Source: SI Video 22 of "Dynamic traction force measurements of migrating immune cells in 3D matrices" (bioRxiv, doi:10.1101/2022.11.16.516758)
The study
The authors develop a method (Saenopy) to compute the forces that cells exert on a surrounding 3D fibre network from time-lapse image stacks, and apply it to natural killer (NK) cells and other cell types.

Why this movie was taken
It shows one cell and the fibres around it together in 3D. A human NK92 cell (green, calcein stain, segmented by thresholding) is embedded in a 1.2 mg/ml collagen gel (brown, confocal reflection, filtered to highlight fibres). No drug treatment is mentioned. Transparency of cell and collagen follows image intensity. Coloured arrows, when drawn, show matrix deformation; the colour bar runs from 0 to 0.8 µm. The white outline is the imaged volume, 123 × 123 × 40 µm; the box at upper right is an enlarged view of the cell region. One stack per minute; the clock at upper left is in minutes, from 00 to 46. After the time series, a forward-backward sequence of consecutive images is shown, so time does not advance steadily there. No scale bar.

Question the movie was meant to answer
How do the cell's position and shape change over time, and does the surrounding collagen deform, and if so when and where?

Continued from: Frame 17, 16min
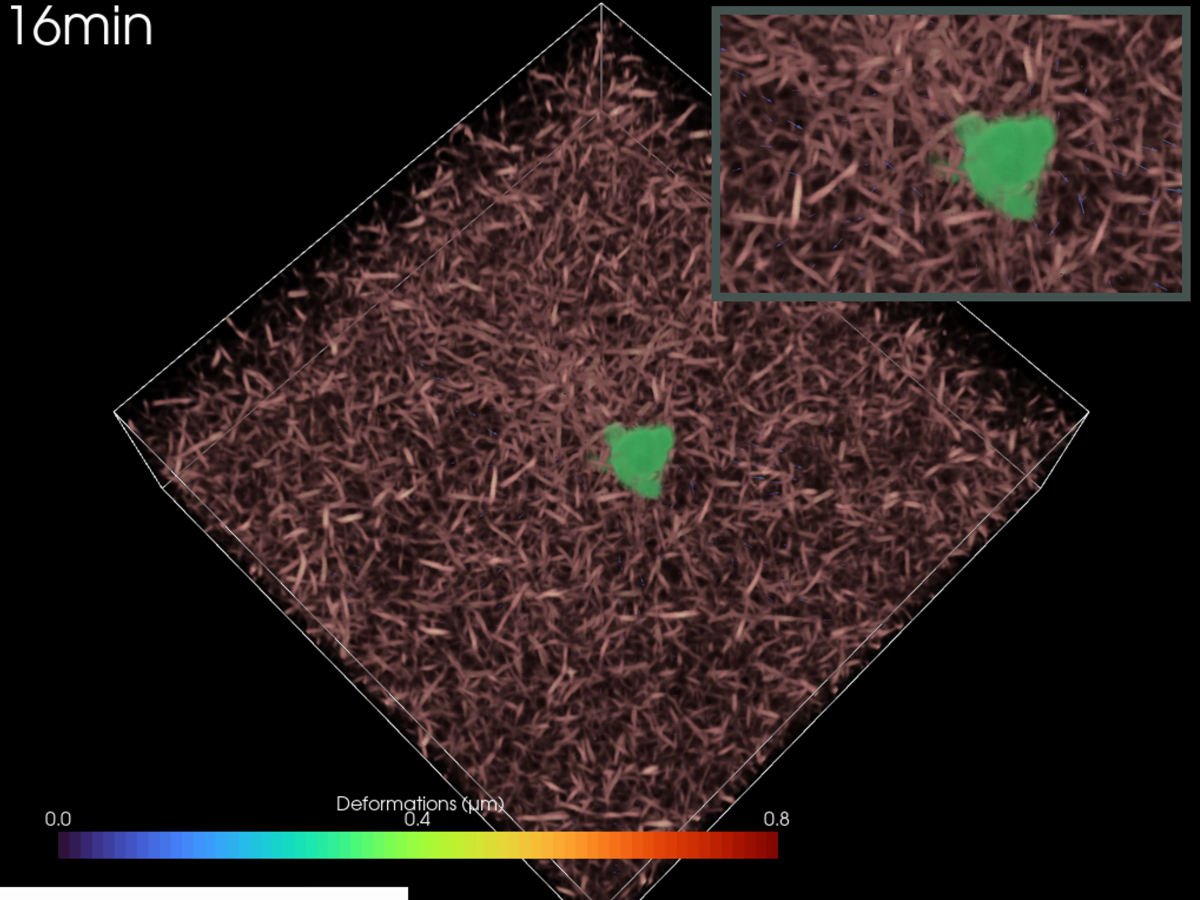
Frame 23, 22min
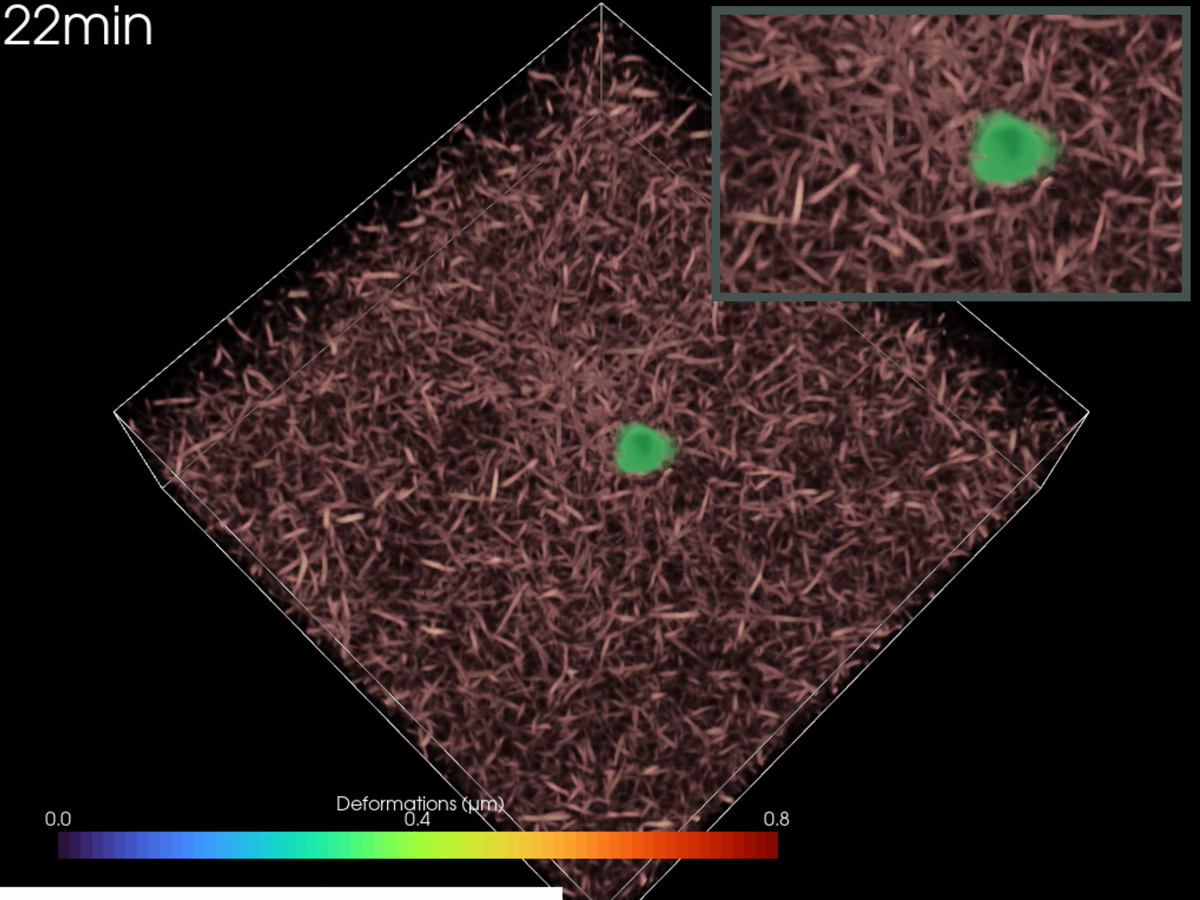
The NK cell abandons its exploratory protrusions and enters another quiet pause. The front-flank lobes flatten and the rear lobe is drawn in by 17–18 min. Over the whole interval the faint rear margin comes forward about 4 µm while the leading edge gains less than 1 µm, leaving a compact body about 10–11 µm across. This was retraction rather than a migration step, probably driven by cortical tension.

From 19 min the calcein signal concentrates toward the rear flank, most clearly at 20–21 min, while the leading side thins into a faint, ragged fringe that is mostly withdrawn by 22 min. Cytoplasm may have gathered at the back as a thin protrusion probed ahead, or the cell may be thicker in depth there; neither needs more calcein. A bright collagen-reflection spot appears beside this fringe at 20–21 min where none stood out before the cell arrived, so the cell may be gathering fibres at the pore it is testing, although reflection from the cell itself is possible.

The collagen shows scattered outward shifts near 0.1 µm at 17 min, probably the tail end of the recoil, and almost none later. Neither probing nor retraction needs a new measurable pull.

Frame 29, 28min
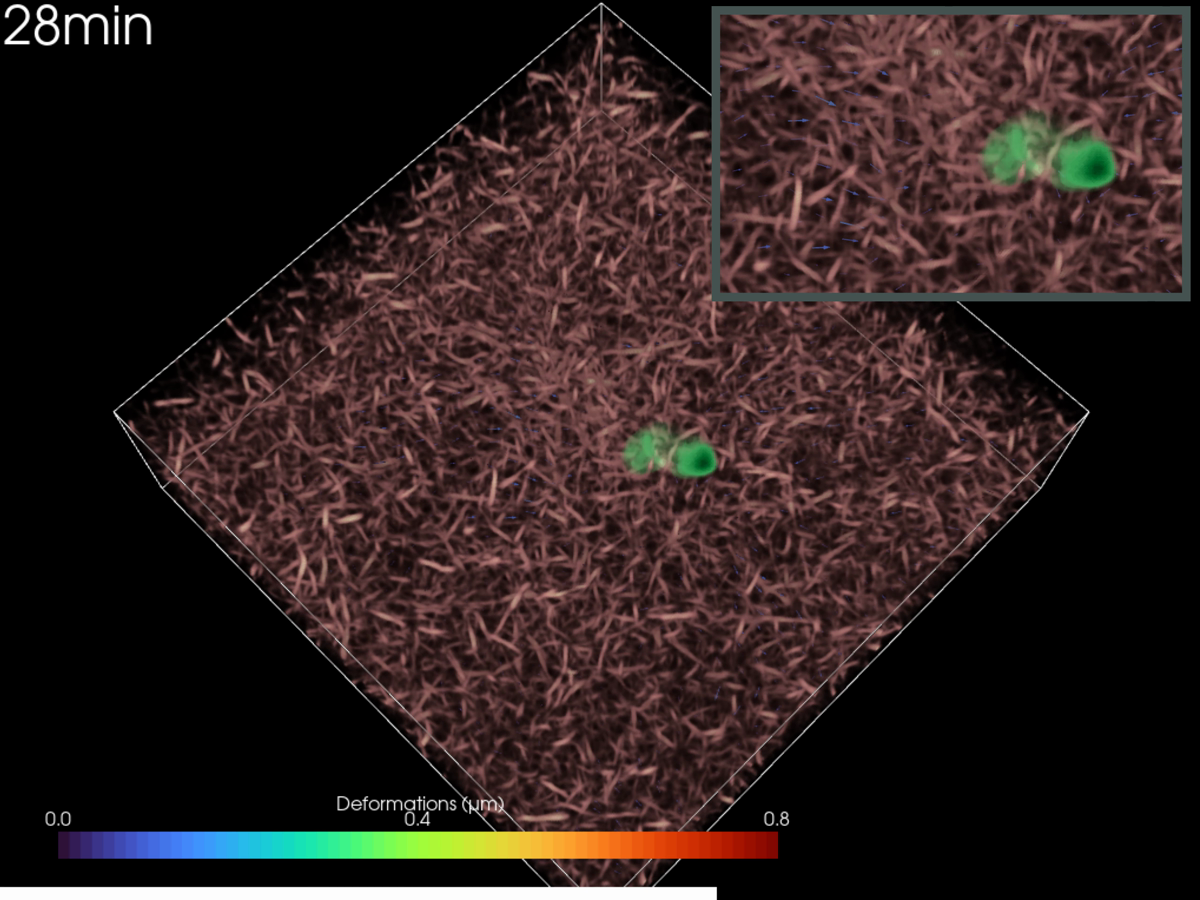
The NK cell ends its pause and squeezes into a new gap, changing shape well before it moves the matrix. From 22 to 26 min its rear alternates between ragged and compact while the leading edge stays put. The front then advances about 4 µm by 27 min and almost 4 µm more by 28 min, on the side where a faint fringe remained at 22 min, so that last probe may have found a passable pore.

By 28 min the cell spans about 17 µm, with a compact, calcein-dense front lobe joined to a faint rear across a narrow waist where fibres show through. The bright reflection spot first seen at 20–21 min, still in nearly the same place, now lies at this waist, so it probably marks matrix at the constriction rather than something carried by the cell front. Probably cytoplasm has flowed through, the bridge being too thin or dim to segment well. Whether the nucleus has passed is unknown.

Collagen hardly moves further through 27 min, so the advance needs no added pull, as in amoeboid squeezing. Because fibres drawn in earlier are still displaced, this does not show that total force is low. Only at 28 min do fibres well behind shift toward the cell, by about 0.1 µm, possibly the start of contraction.

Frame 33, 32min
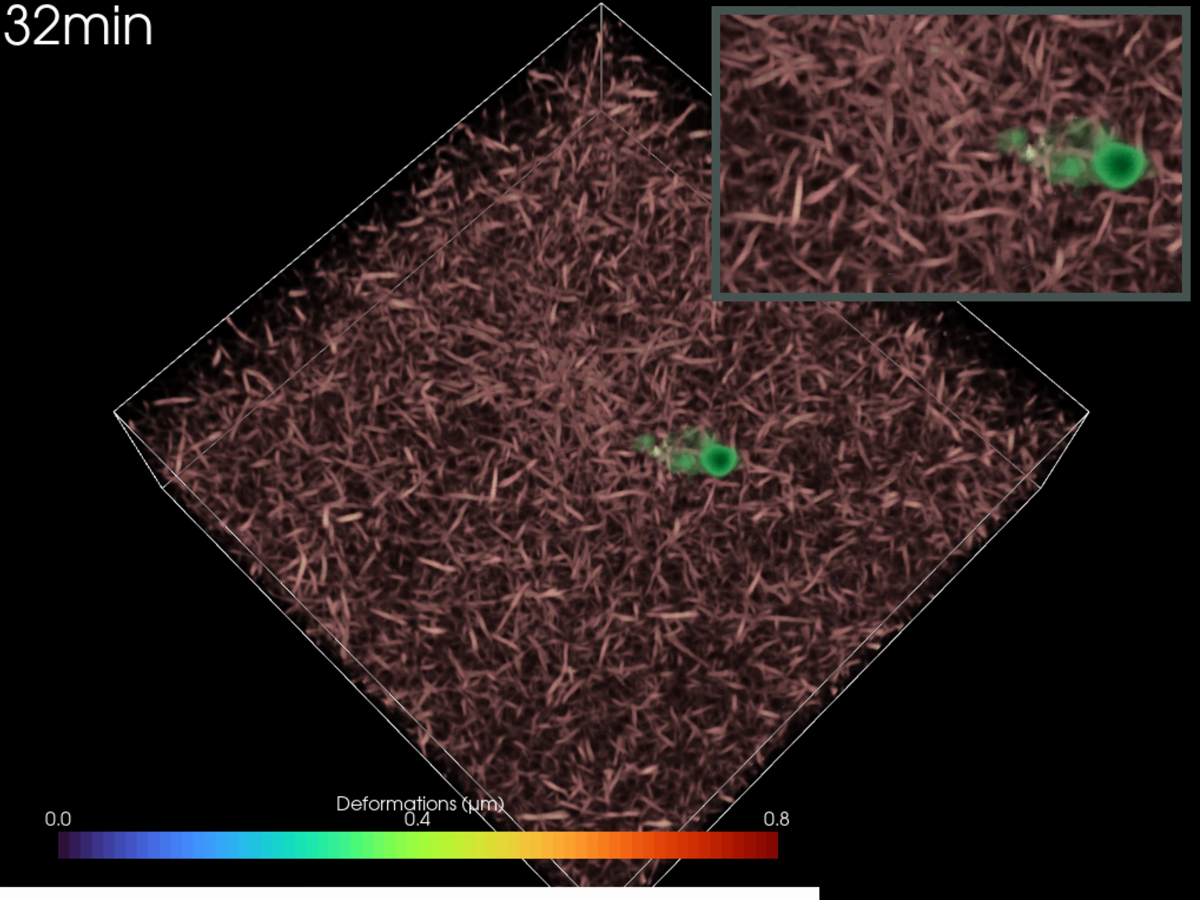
The NK cell stretches rather than completing its step: the front gains about 3 µm by 29 min, then less than 1 µm up to 32 min, while the rear comes forward about 2 µm and stalls. The cell now spans about 18 µm. Its broad rear narrows into a patchy tail ending in a small knob, and the waist of 28 min is no longer distinct, so cytoplasm has probably drained forward, although patches near the calcein threshold make the tail's outline unreliable. The knob looks detached at 32 min but was connected at 30–31 min, so it is probably held by a thin, unsegmented strand rather than shed.

At 29 min fibres about 15–35 µm behind the cell shift away from it by up to 0.25–0.3 µm, where they had shifted weakly toward it at 28 min. Averaged over that region the movement back is about 0.1 µm, a little more than the gain at 28 min. This fits release of the rear pull together with a little of the tension stored earlier; no outward push is needed. From 30 min the collagen is nearly still, so the trailing tail does not measurably change its load on the matrix, although a steady pull would not show in the arrows.

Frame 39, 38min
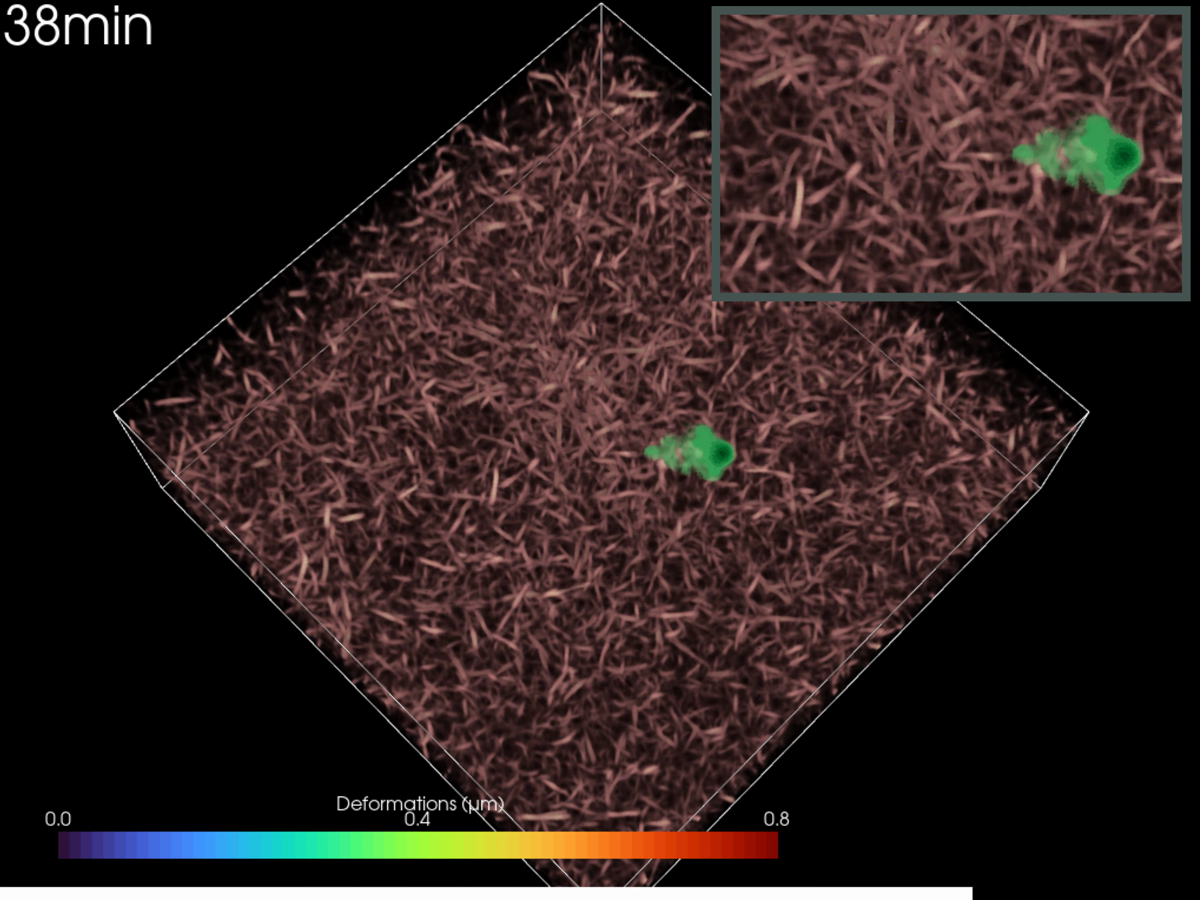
The NK cell stays anchored front and rear, without moving on. Its leading edge stays within about 1 µm throughout, and the tip of its tail lies in nearly the same place at 33, 37 and 38 min, as a separate knob at 33 and 37 min and as a pointed end at 38 min. The visible rear almost vanishes at 35 min, leaving a dense round front about 6–7 µm across with faint traces behind, then reappears at 36 min and is fullest at 38 min, when the cell spans about 16 µm. The visible area halves in one minute and nearly triples in the next three. Such swings, with the tail tip back in the same place, fit a thin, persistent tail crossing the calcein threshold better than full retraction and regrowth, though some cytoplasm may also move between front and tail.

Blunt lobes at both front flanks by 38 min are probably renewed probes, much like those at 16 min. The stalled front suggests that the pore ahead is blocked or that polarity has weakened. A tail tip that holds its place may be caught on fibres.

The collagen stays nearly still, with only a few tiny, remote shifts around 35–36 min, so neither the probes nor the tail change the load on the matrix measurably.

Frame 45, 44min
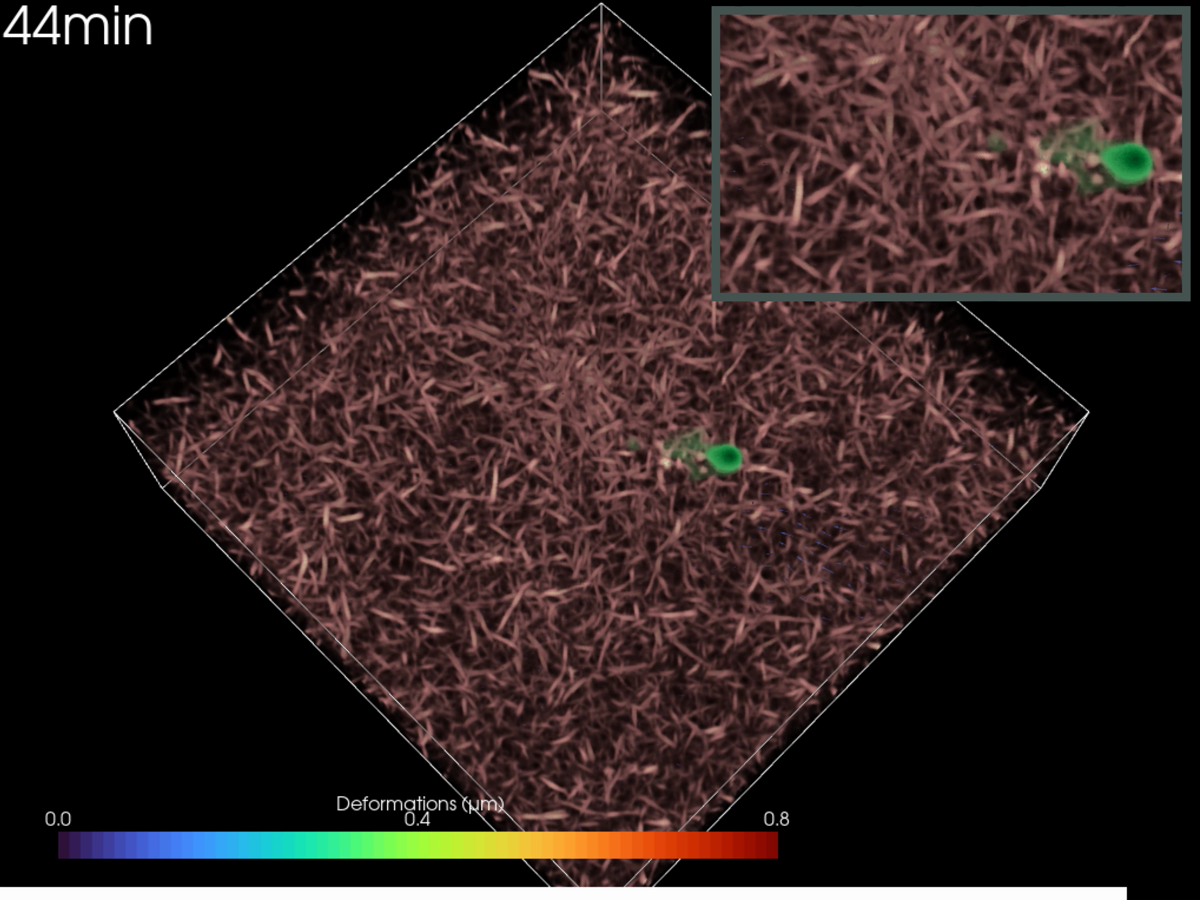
The NK cell gives up its front-flank lobes and stays nearly in place, then edges forward with a compact front and a sparse tail. The flank lobes are mostly gone by 39–40 min, so they were probably failed probes. The leading edge holds until about 42 min, then gains only about 1–1.5 µm by 44 min, ending as a smooth, calcein-dense lobe about 6–7 µm long.

The rear thins to patches at 40 min, fills again at 41–42 min with a thin tail and then a knob, and fades once more by 44 min, leaving a faint speck far behind. Cytoplasm may be shuttling between front and tail, but a dim rear crossing the segmentation threshold fits such rapid reversals as well, which weakens my reading of true regrowth at 36–38 min. The speck is probably still tethered.

The collagen stays nearly still; a few near-zero shifts to one side ahead at 44 min are too weak to call a new pull.

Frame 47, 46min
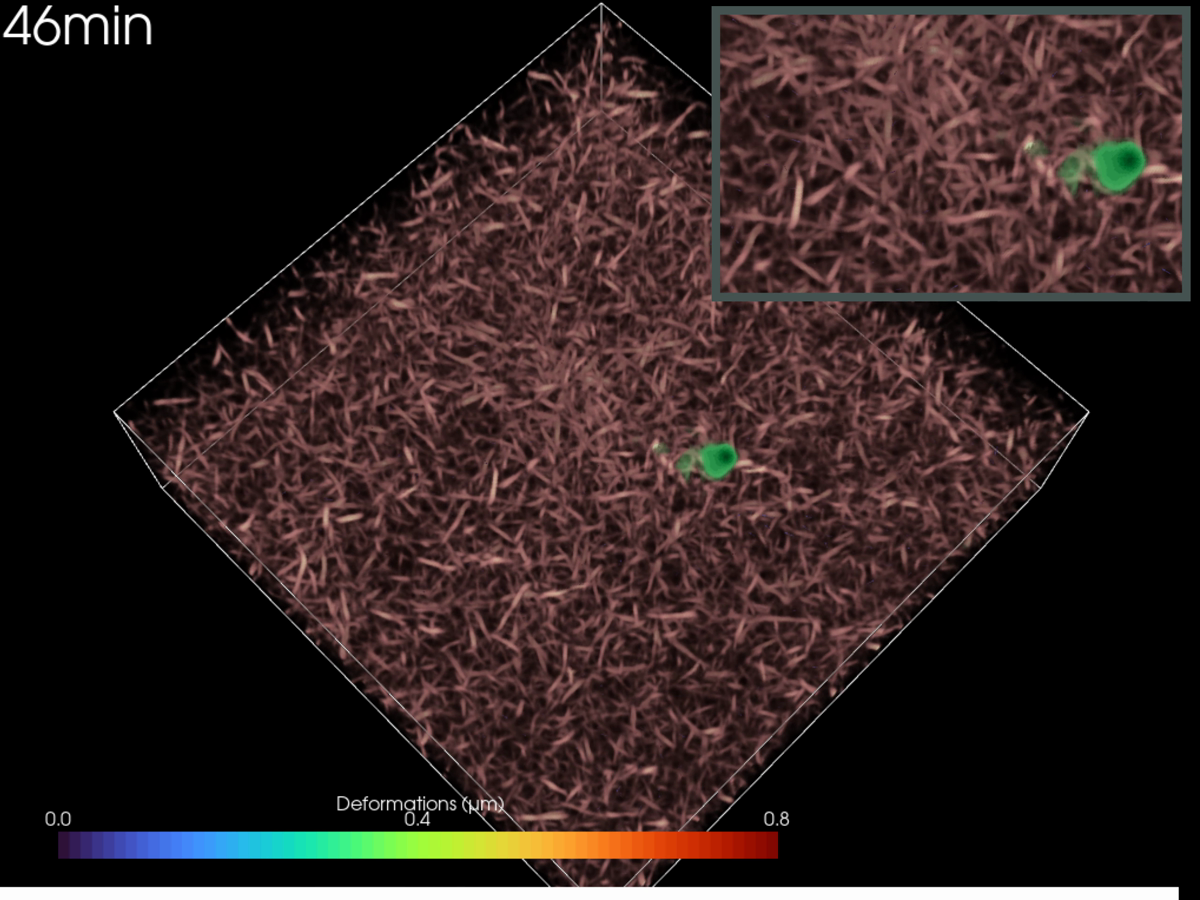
The NK cell gathers its tail without completing another step. At 45 min the front holds or edges slightly forward while the sparse rear shortens. By 46 min the calcein-dense lobe is broader, about 7 µm across, with one faint patch close behind and a speck farther back. The calcein-visible cell shortens from about 20 to 15 µm, so cytoplasm has probably been drawn forward into the lobe by cortical tension, though threshold crossing could exaggerate this. The distant speck is absent at 45 min, so I cannot tell whether the nearer one at 46 min is the same remnant reeled in.

The leading edge slips back by about 1 µm, so the small gain I described up to 44 min was probably a reversible shape change rather than firm progress.

The collagen remains nearly still, but it has not returned to where it began: along the axis of the first pull, fibres are still drawn in by about 0.6 µm on average from their 00 min positions, roughly two-thirds of the maximum reached at 13 min. The clear new pulls all fall within the first 13 min. What remains may be tension still held, lasting rearrangement of fibres, or slow settling of the whole gel.

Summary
An NK cell crosses collagen by combining protrusion, contraction and rear retraction, and this one alternated steps with pauses. At 01 min it advanced 7–8 µm as fibres ahead and behind shifted inward, a contractile pattern probably powered by actomyosin. Its front pushed on at 02 min as fibres came in slightly further, and its tail was drawn in by 08 min without the matrix springing back. Weaker pulls came at 11 min, during a second step, and at 13 min, with the body still; at 14 min the fibres partly recoiled. Blunt lobes at 16 min were withdrawn by 22 min, probably failed probes of nearby pores. From 26 to 29 min the front gained about 11 µm and the cell narrowed at a waist, consistent with amoeboid squeezing, with little new matrix motion until 28 min. It then stalled, with a tail that came and went near the calcein threshold.

The arrows follow minute-to-minute change: fibres stay displaced when the arrows fade. Still collagen therefore means unchanging force, not zero force.

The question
The movie answers this largely in projection. The cell moved about 30 µm, mostly by 29 min, changing from compact (00 min) to lobed with a strand (04 min), three-cornered (16 min), and a dense front with a patchy tail (32 and 46 min). The collagen moves in brief, mainly early episodes: inward by up to 0.5–0.6 µm ahead and 0.3–0.4 µm behind at 01 min, slightly more at 02 min, then again at 11 and 13 min. Outward shifts at 14 and 29 min are best read as partial recoil of stored displacement; those at 12 min are local and less certain. About two-thirds of the peak inward displacement along the first axis of pull, roughly 0.6 µm on average, remains at 46 min. Depth movement, absolute force and causation remain unresolved, and one cell cannot show what is typical.

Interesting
1. Advance is not tied to new deformation. The cell moved strongly with added pulling at 01 min but advanced at 26–27 min with almost none, so it may switch between gripping and squeezing. Moderately sure, since a steady pull would not show in the arrows. Test: integrin or myosin inhibition with an actin reporter.

2. The matrix does not fully recoil. Fibres may be held under tension or lastingly rearranged; part of the inward shift from 02 to 10 min is as large 50 µm away as nearby, so gel settling may contribute. Moderately sure of the displacement, unsure of its cause. Test: relax the cell with cytochalasin D at the end and see how far the fibres return, beside a cell-free gel.

3. The visible cell shrinks from a body 10–13 µm across to a dense 6–7 µm lobe with a sparse tail, without net advance from 32 to 46 min. Its visible area changes two- to threefold within minutes, so thresholding explains part of this; trapping in a pore or loss of volume or viability could add to it. Test: membrane and nuclear labels, a death dye, and unthresholded volumes.

4. A bright collagen-reflection spot appears beside the leading fringe at 20–21 min, lies at the waist at 28 min and then beside the tail, within about 2 µm of one place. Others join it later. Fibres may be bundled there and snag the tail, or shed cell material may reflect light. Low confidence. Test: label collagen fluorescently and check whether the spot persists once the cell leaves.

